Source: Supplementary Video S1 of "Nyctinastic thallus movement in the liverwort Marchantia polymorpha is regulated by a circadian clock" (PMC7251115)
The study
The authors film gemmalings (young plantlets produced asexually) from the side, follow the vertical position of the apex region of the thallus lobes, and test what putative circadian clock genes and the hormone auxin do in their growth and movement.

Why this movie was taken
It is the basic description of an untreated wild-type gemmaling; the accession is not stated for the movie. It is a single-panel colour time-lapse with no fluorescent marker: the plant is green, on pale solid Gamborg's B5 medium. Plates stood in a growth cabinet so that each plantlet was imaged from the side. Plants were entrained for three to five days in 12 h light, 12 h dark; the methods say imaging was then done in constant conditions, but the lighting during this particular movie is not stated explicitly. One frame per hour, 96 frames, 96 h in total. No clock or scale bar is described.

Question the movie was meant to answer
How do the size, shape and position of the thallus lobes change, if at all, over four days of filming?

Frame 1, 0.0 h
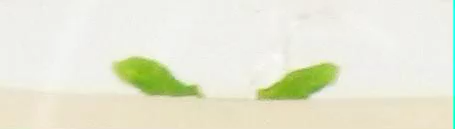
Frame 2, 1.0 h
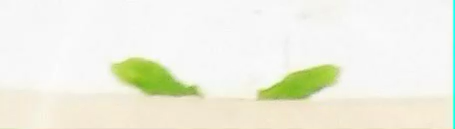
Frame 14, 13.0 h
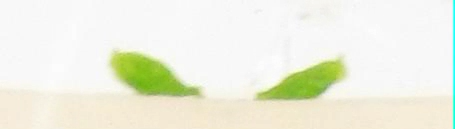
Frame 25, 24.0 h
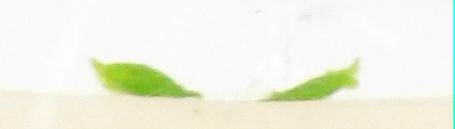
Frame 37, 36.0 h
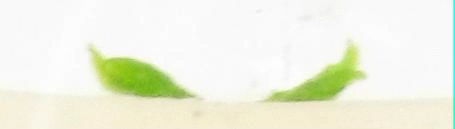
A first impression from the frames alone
The tips reach outward in daily steps that change from retreat to plateau to slowing. Frames: both tips advance away from the bases mainly during the downswings (about 16-29 h, 43-57 h, 67-82 h). Between these the left tip retreats at about 5-13 h and 29-40 h, only stalls at about 57-67 h, and merely slows at about 84-92 h. The right lobe's outermost point shows a similar staircase, although which point is outermost changes. Known: bending a strip changes its straight-line reach without growth, and in other plants elongation can be clock-gated. Inference: net extension may be gated to the downswing phase, or steady growth may be added to a bend whose inward component shrinks. The notes treat growth as a smooth carrier under the rhythm. Rhythmic extension of the lobe itself would be a separate output.

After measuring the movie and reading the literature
Daily outward steps are mostly bending
In one filmed liverwort plantlet both lobe tips move outward in daily steps that are mostly the sideways view of the known up-and-down bending added to growth; a leftover daily rhythm in traced lobe length is seen, but it does not keep the same timing across plants, so clock-timed elongation is not shown.

Clock-gated elongation, the bolder half of the idea, is not established. A test on every lobe of the four movies found length gain timed to the downswing in 3 of 8 lobes: both in S1 and one in the mock plant. The other mock lobe changes sign with the height measure, both lobes on 10 nM auxin do the opposite, and the two on 100 nM show no link. Without added auxin the count is 3 of 4, from two plants. In S1 neither lobe is significant alone against surrogates (p 0.13 and 0.06). Marks on the surface, a second camera and mutant movies would be needed; none exists here.

What is secure is the movement. In S1 both tips go outward in steps. The left tip retreats 12 px from about 30 to 39 h, holds still from 57 to 68 h and slows near 84-92 h. The right tip stalls at the same times without retreating. Reach grows fastest in mid-downswing, at every threshold tried. The mock plant shows a similar staircase in span, about every 25 h; the auxin plants show it weakly.

Most of this is geometry. A rising lobe loses horizontal reach without shrinking. Artificial strips that grew smoothly but bent as the real lobes did gave about 62% of the left and 87% of the right reach rhythm, and about 62% in the mock plant. The change from retreat to slowing follows as the left lobe flattens from about 37 to 17 degrees.

A residue remains. The traced left lobe measured 128 px at 28 h, 129 at 40 h and 150 at 55 h, and its rate swung by 0.62 px/h where strips gave 0.07. In-plane bending therefore does not explain it. Changing projection may: tips turn from thin to broad, new corners appear, and length gain goes with tip thinning in 8 of 8 lobes, though that link is partly automatic. I cannot separate this from real growth.

The source paper plots vertical position and angle only and calls the movement probably growth related. Its set-up figure shows a single side view. The nearest paper opened, PMC3489599, describes the same oscillating projected length in flowering plants and attributes it to vertical movement on average growth. New here is the liverwort case and the share due to bending. My searches found no bryophyte report of rhythmic elongation, which is not proof of absence.

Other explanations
(1) Steady growth plus in-plane bending only. For: most of the reach rhythm, right phase. Against: simulation leaves an arc-length rhythm in 2 of 2 S1 lobes and in the mock plant. Likelihood 0.2. (2) Out-of-plane turning, rolling, or new tip corners coming into view make projected length rhythmic. For: left tip is a thin spike when raised and broad when lowered; new apical corners appear in the mock right lobe; measured length gain goes with thinning of the outer 12 px in 8 of 8 lobes, r 0.7 or more in 4 of 8; phase against downswing varies between lobes. Against: the thinning link is partly automatic when a narrow tip grows out; simple lifting of an oblique lobe would lengthen the projection in the upswing (inference), opposite to S1. Likelihood 0.5. (3) Real elongation rhythm, but with a phase set by auxin or plant and not by downswing. For: S3 left and right length rates agree with each other (r 0.62, p 0.0005) while opposing the downswing. Against: one plant. Likelihood 0.15 beyond strict gating. (4) Segmentation, lighting or drift. Against: threshold-independent, two opposed lobes, second monochrome movie. Likelihood 0.03. (5) Base shift: the left inner edge does recede from 203 to 189 px, but length was taken from a fixed anchor at 192 px; likelihood as main cause below 0.05.

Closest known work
Nearest opened: PMC3489599 OSCILLATOR (passages): in Arabidopsis, petunia and tomato, projected leaf length rises with superimposed daily oscillations, which the authors read as vertical movement added to average growth. Same geometry; what is left as new is its appearance in a liverwort lobe seen from the side, and the estimate that bending makes about 62-87% of the rhythm. PMC7251115 (source, opened in full): the vertical rhythm and a growth-related hypothesis; no horizontal travel or length. PMC9202859 (opened, passages): hourly projected-area growth of Marchantia gemmalings in constant light and evening-complex control of growth rate; passages read compare growth rates, no rhythm of elongation reported. PMC12451244 and PMC5140061 (opened, passages): nutation kinematics, with warnings that single-camera elongation is biased by projection and that tip tracking does not reveal growth. PMC11213255 (opened, passages): separates leaf elongation from angle, cites Dornbusch 2014 on differentially phased leaf growth and movement in Arabidopsis (PMC4247567: tried, not in the open collection; title only).

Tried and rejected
Wholly bending with steady growth: not sustained, arc length also stepped in simulation comparison. Gating to the downswing as a general rule: rejected by the per-lobe test; whole-plant length against mean downswing is r 0.34, p 0.27 in the mock, -0.60 in 10 nM IAA and 0.30, p 0.07 in 100 nM IAA. Left and right length rates agree in S3 (r 0.62) but not clearly in S2 (0.33, p 0.10) or S4 (0.07). Geodesic length was set aside because it cuts corners (0.24 px/h spurious rhythm on the right lobe); contour lengths were too jumpy; projected area runs at a different phase (about 5 h against 17 h for length in the mock), so it was rejected as a growth measure. Strips with exaggerated bend sometimes broke at late times in S2 and S4 (a check plot). A check returned no output and was rerun as a check.

